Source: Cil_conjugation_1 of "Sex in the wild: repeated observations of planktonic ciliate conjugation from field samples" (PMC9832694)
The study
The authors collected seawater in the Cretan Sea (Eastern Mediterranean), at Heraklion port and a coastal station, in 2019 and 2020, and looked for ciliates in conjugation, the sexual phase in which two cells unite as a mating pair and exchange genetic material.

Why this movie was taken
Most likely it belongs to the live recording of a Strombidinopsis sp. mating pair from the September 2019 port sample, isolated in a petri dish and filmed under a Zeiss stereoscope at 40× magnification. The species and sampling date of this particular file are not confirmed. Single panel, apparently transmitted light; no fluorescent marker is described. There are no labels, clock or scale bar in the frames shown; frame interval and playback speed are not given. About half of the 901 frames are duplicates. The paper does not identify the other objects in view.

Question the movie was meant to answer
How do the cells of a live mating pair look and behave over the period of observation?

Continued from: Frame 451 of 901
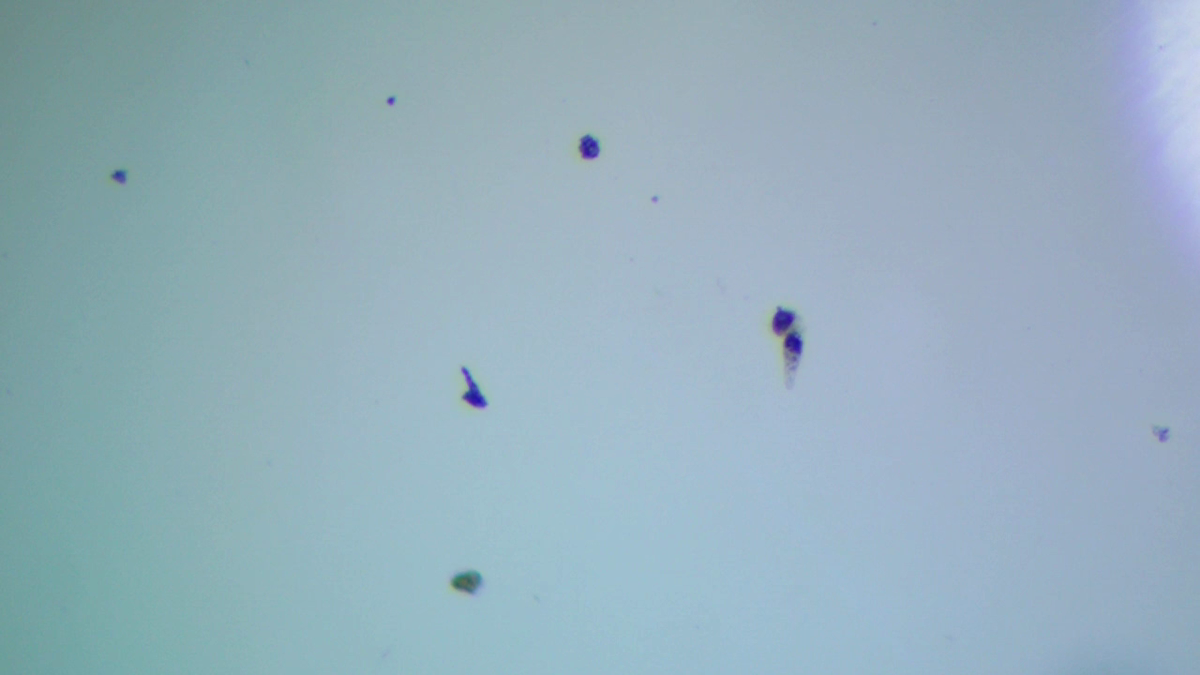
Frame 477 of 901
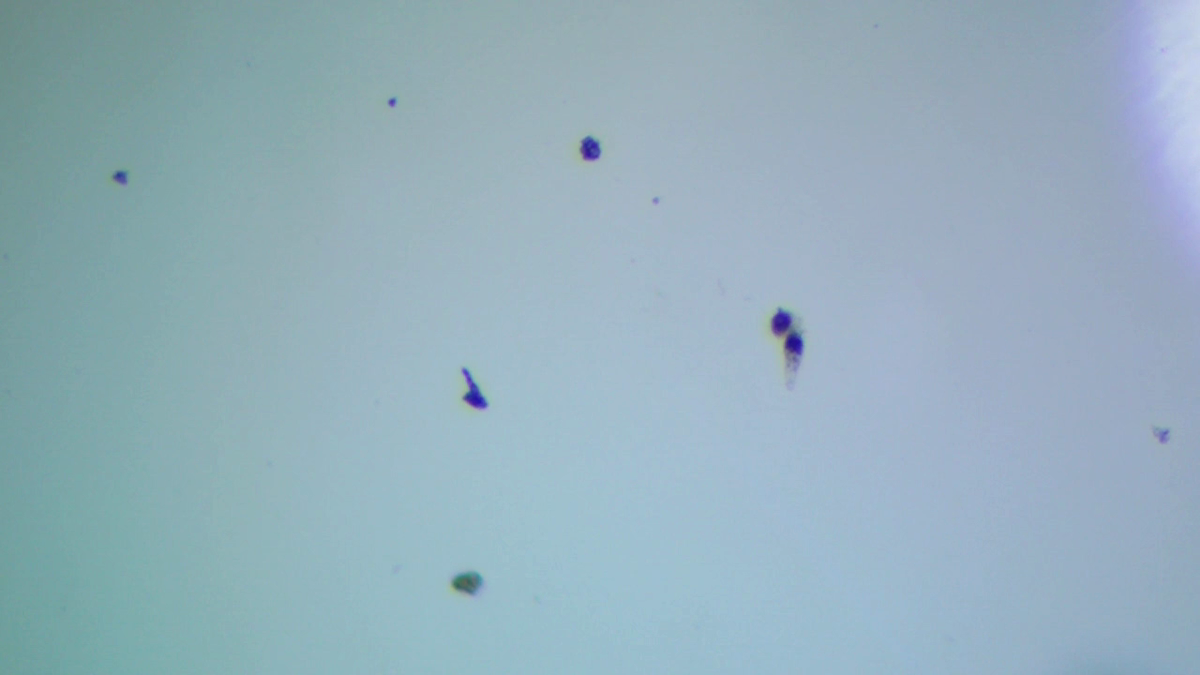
The candidate pair stays joined and makes a small further turn, bringing the outer partner back close to an outline seen earlier. Its angular shape smooths gradually into a compact oval, with the fixed knob still showing at its far edge. In the tapered partner, the specks again gather towards the dense cytoplasm and leave the thin end paler, while its long axis hardly moves. The outer cell therefore probably tilts about the junction while its mate rolls slightly on its own axis; changes in cell shape or granule position are not needed. Such a return of similar views fits rocking as well as rotation.

The soft fringe beside the junction becomes a little clearer, with a small dark spike at the tapered partner's broad end. Membranelles beating there could blur into such a fringe, but so could clear material between the cells, and neither is resolved. The pair gains no distance and shows no loosening of its junction.

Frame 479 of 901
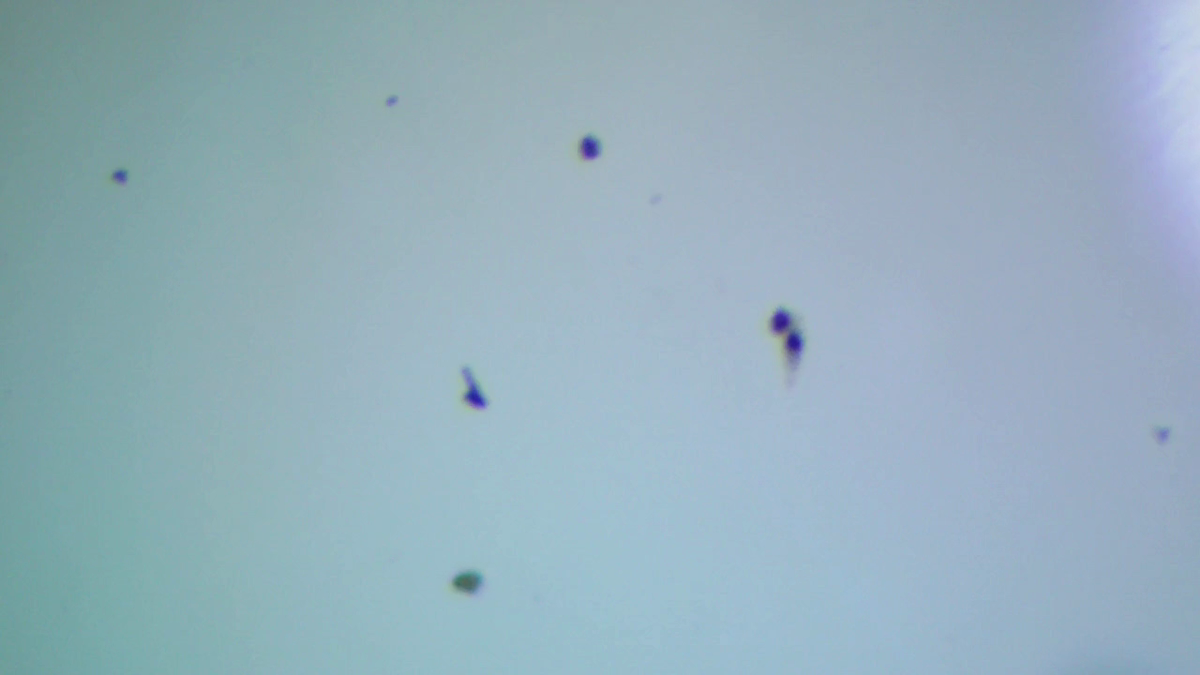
The candidate pair shows no biological change over this very short interval: the two cells stay joined at the same angle, and neither turns, contracts nor loosens its hold. The fixed knob, the tapered partner's specks and the end of its taper fade, but unrelated particles across the dish soften and shift slightly at the same moment, so a focus change or small jolt explains the loss better than retraction or granule movement.

The dense part of each cell keeps its place relative to its mate, which gives no sign that the disturbance set off an escape jump or separation. Free-swimming planktonic ciliates often jump when disturbed, but this shift may never have reached the cells as a water movement, so their calm says little about their responsiveness. Ciliary activity cannot be judged here, because the fringe beside the junction is now blurred along with everything else.

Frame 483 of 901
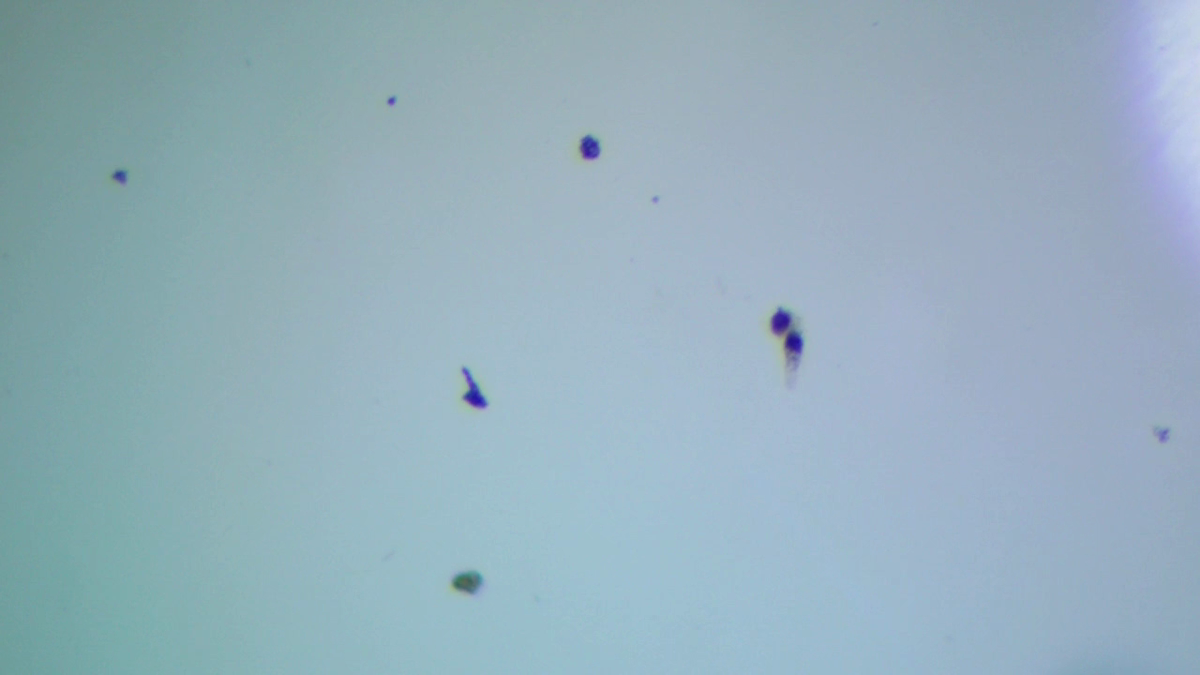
The candidate pair again shows no biological change: the two cells stay joined at the same angle and place, with no turn, contraction or loosening. The fixed knob and the specks in the tapered partner reappear where they were before the blur, while unrelated particles sharpen in step. This supports the earlier reading of a brief focus loss, and makes granule movement still less likely.

The specks again lie mainly in the half of the taper next to the dense cytoplasm, leaving the end pale, so the cell's visible contents kept their arrangement. The fringe beside the junction stays soft even though the knob is distinct again. Membranelles beating faster than the camera can follow would look like this, but so would a thin structure lying at another depth, so ciliary activity remains an inference. The interval is too short to tell whether the slow turning has paused.

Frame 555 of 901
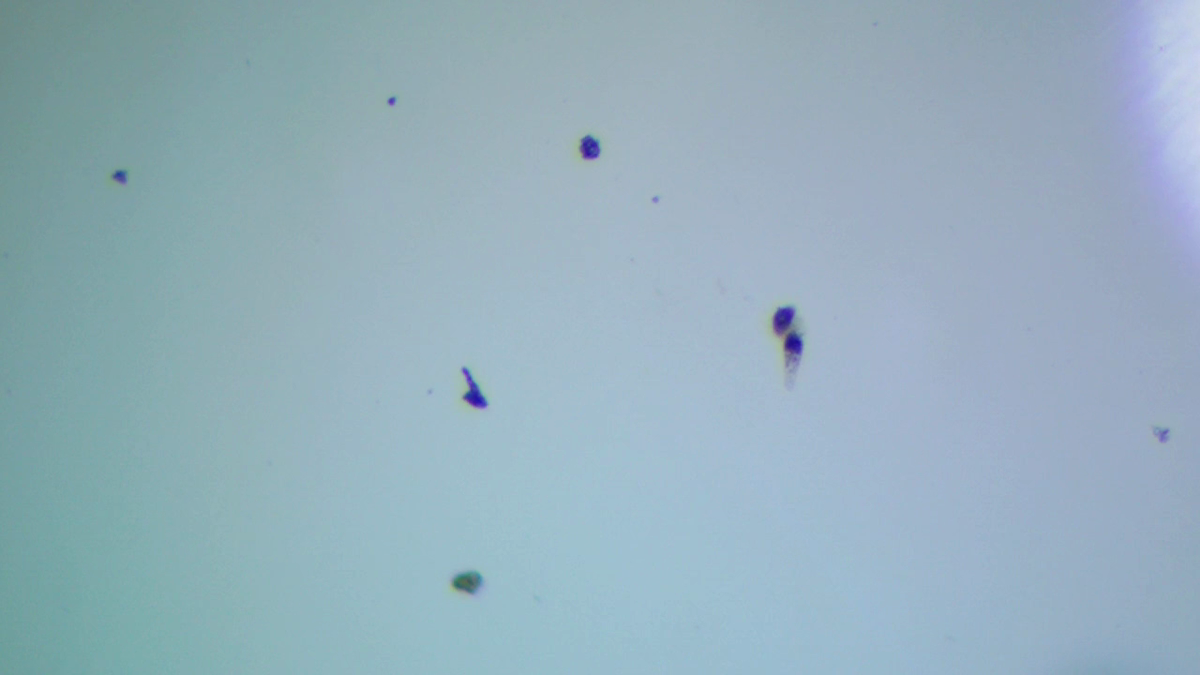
The candidate pair stays joined, and the outer partner makes another slow swing, so the motion did resume or continue after the brief focus loss. The cell stays round for roughly the first third, then lengthens smoothly into an oblique oval with a paler, mottled centre, and covers the fixed knob as it does so. Its free end leans to one side of its mate's long axis, unlike the nearly end-to-end view of the earlier oval, so the swing is not an exact repeat. The other cell's specks gather into a band below its dense cytoplasm while its axis stays still, as a small roll would cause.

Soft fringe persists at the tapered cell's broad end, where membranelles would be expected, but no flicker shows there.

A tiny body travels towards the rod-shaped particle and slows smoothly as it nears it, while a fainter one creeps past the pair. They may be small swimming cells, or specks carried by water and settling. If the larger particles have settled on the dish, their stillness cannot rule out a current, so ciliary drive remains only probable.

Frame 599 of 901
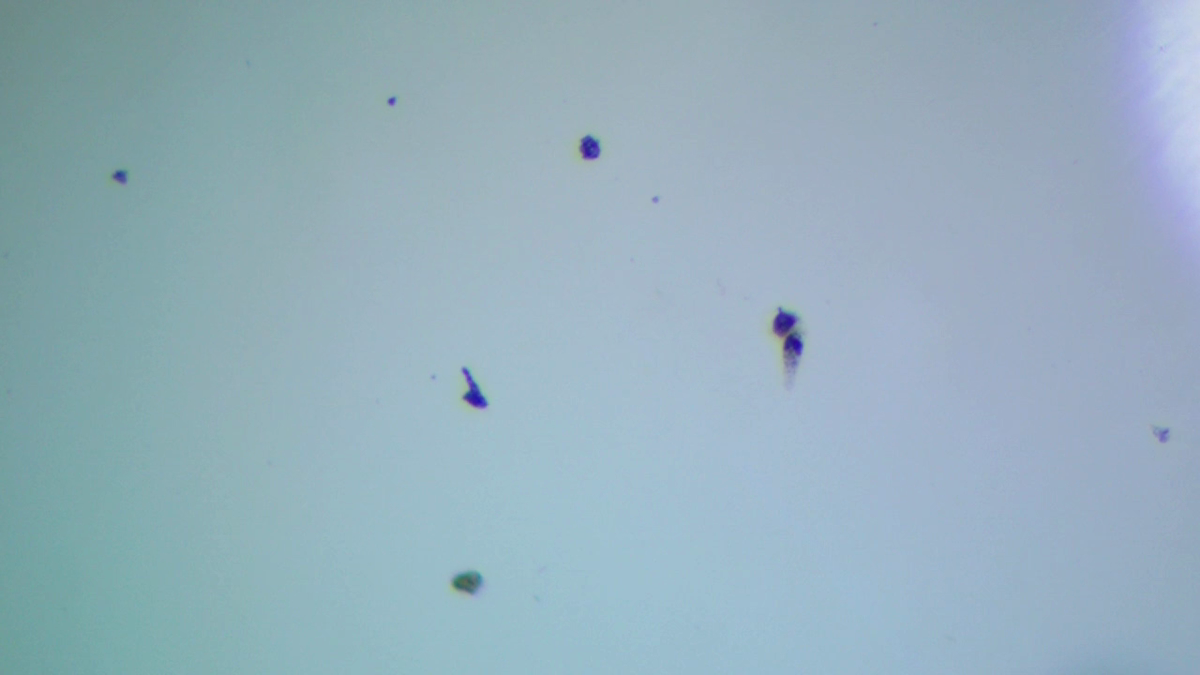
The candidate pair stays joined, and the outer partner swings back to the compact, angular view. Its oval shortens smoothly through the first half of the interval, then changes little, and its free corner leans further to one side. The knob shows again as the cell draws back from it. The cell has now covered and uncovered the knob three times without shifting it, which fits a speck or strand fixed to the dish and not a tip or ciliary tuft of the cell.

In the tapered partner, the dense cytoplasm now lies more to one side and the specks spread along the taper, as in the earlier angular view, while its long axis stays within a few degrees. A slight roll of this cell together with a hinging outer partner explains both. The outer cell's views recur but do not follow one fixed order, so neither steady rotation nor simple rocking describes them.

This swinging fits weak ciliary beating by an attached cell, although a local current could also move it. The fringe persists at the tapered cell's broad end, without resolved membranelles, and the junction shows no loosening.

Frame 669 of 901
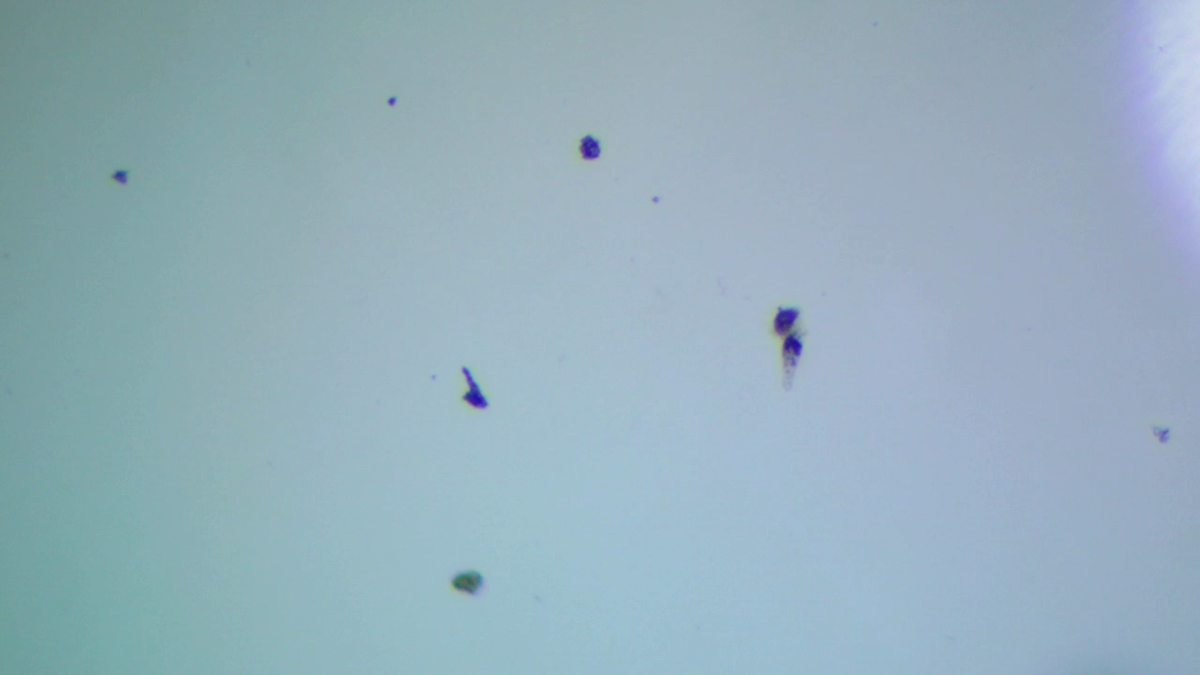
The candidate pair stays joined, and the outer partner changes little for more than half the interval, then draws out obliquely late on. Its free end reappears as a blunt corner leaning away from its mate's long axis, while the fixed knob shows at the opposite edge; together they give the outline a cup-like look. A foreshortened cone tilting back towards side view explains this better than a swelling cell, since its length grows only slightly and its width does not. The blunt edge between corner and knob is therefore probably not an oral end.

At the tapered partner's broad end, the fringe now resolves into several short, dark bristles, the best sign so far of membranelles. They hold their positions through the last frames of the interval, so they are not seen to beat; resting cilia or strands of clear material would both look like this.

Several faint specks move through the dish. One weaves from side to side on its way, as a small swimming cell might, while another slows to rest beside the pair. They do not show a strong current at the pair, and ciliary drive remains probable only.

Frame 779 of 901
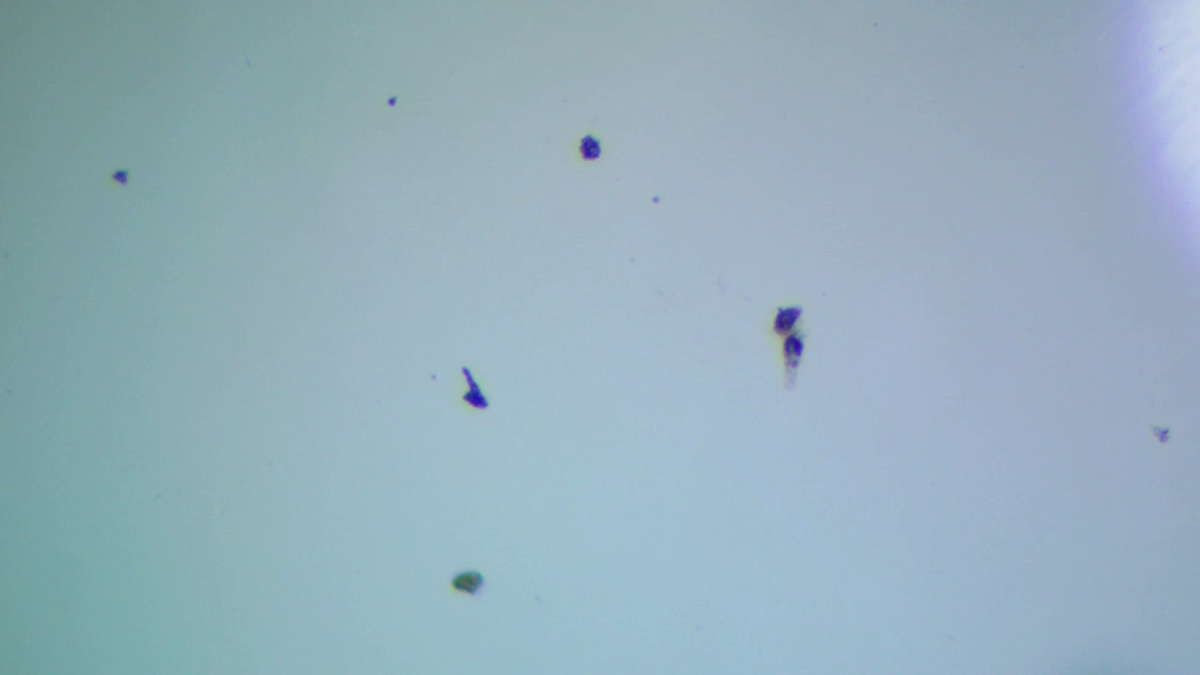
The candidate pair stays joined, and the outer partner nods through another partial cycle, losing its cup-like outline and then regaining it. It rounds up during the first half, stays compact with the fixed knob standing clear beside it, then draws its free corner out again late in the interval. Its dense interior becomes paler and mottled at the same time, as expected if a cone tilts back towards side view and light crosses less cytoplasm. Its length changes by less than a fifth with almost no change in width, so contraction is not needed.

The tapered partner nearly keeps its length and direction but does not restore its earlier pattern: its specks now form a compact patch below the dense cytoplasm, instead of spreading along the taper. The two cells therefore do not move as one rigid body; a separate roll of the tapered cell, or granule movement, could explain the mismatch.

The bristles blur back into a soft fringe, so membranelle beating remains unresolved. The junction shows no sign of loosening.

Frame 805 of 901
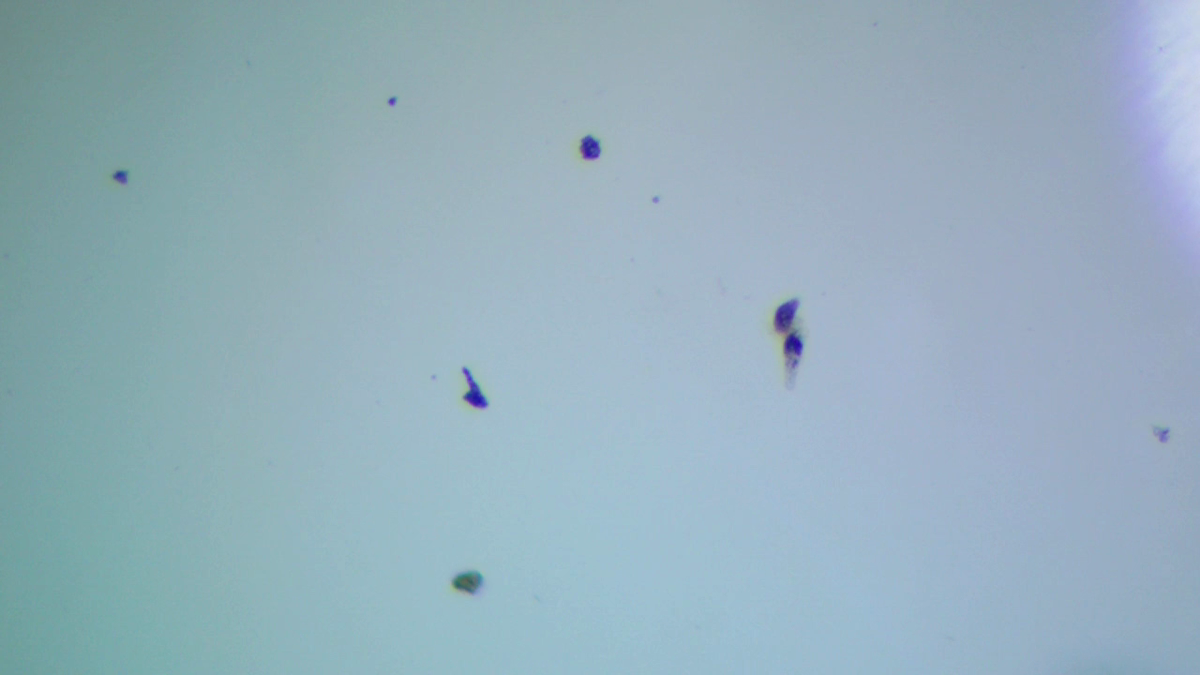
The candidate pair stays joined, and the outer partner swings from its foreshortened view back into a pointed cone. Its free corner draws out smoothly into a narrow tip, making the cell about 15% longer, while the fixed knob at the opposite edge is covered early on. A tilting cell would do this without changing shape, though some real stretching is not excluded.

The cone again narrows away from its mate, as in its first full side view, so union near the broad ends remains the best reading. The tip now lies on the other side of its mate's long axis from that first view. The outer cell has thus swung far round its junction while keeping hold, which suggests a flexible attachment.

The tapered partner holds its place and length while its compact patch of specks spreads along the taper, consistent with a small roll on its own axis. The fringe at its broad end remains soft beside the junction, which shows no loosening; membranelle beating stays unresolved.

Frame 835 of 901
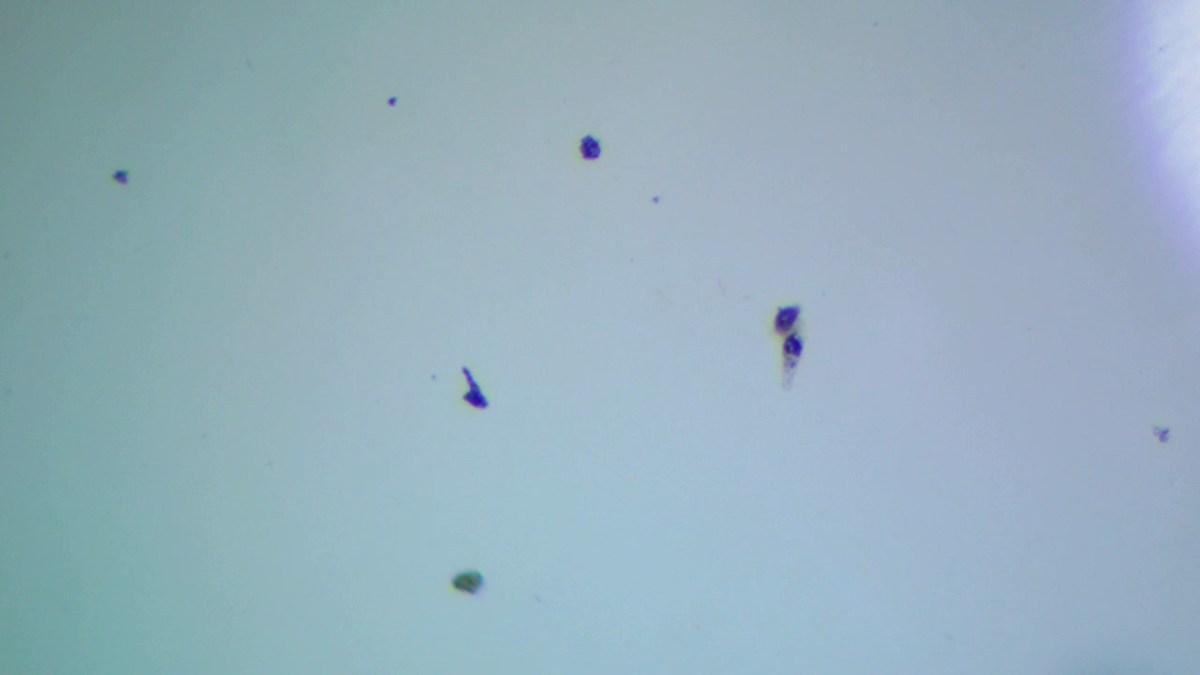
The candidate pair stays joined, and the outer partner tips back from its pointed cone to a foreshortened view, with the change concentrated at the end of the interval. It holds the cone with little change for most of the interval, then shortens within the last few frames and uncovers the fixed knob at its opposite edge. The cell does not clearly widen, so a quick tilt still fits better than contraction, although the speed makes a brief contraction harder to dismiss.

Going out to a cone and straight back suggests rocking about the junction. Uneven ciliary beating by a held cell could produce such a hold and sudden swing.

The tapered partner swings its thin end slightly while its specks stay spread along the taper, so it does not restore the compact patch seen when its mate last had this outline; some independent rolling or granule movement is possible. Both cells now show a pale spot in their dense part, perhaps a vacuole or thinner cytoplasm. The junction shows no loosening.

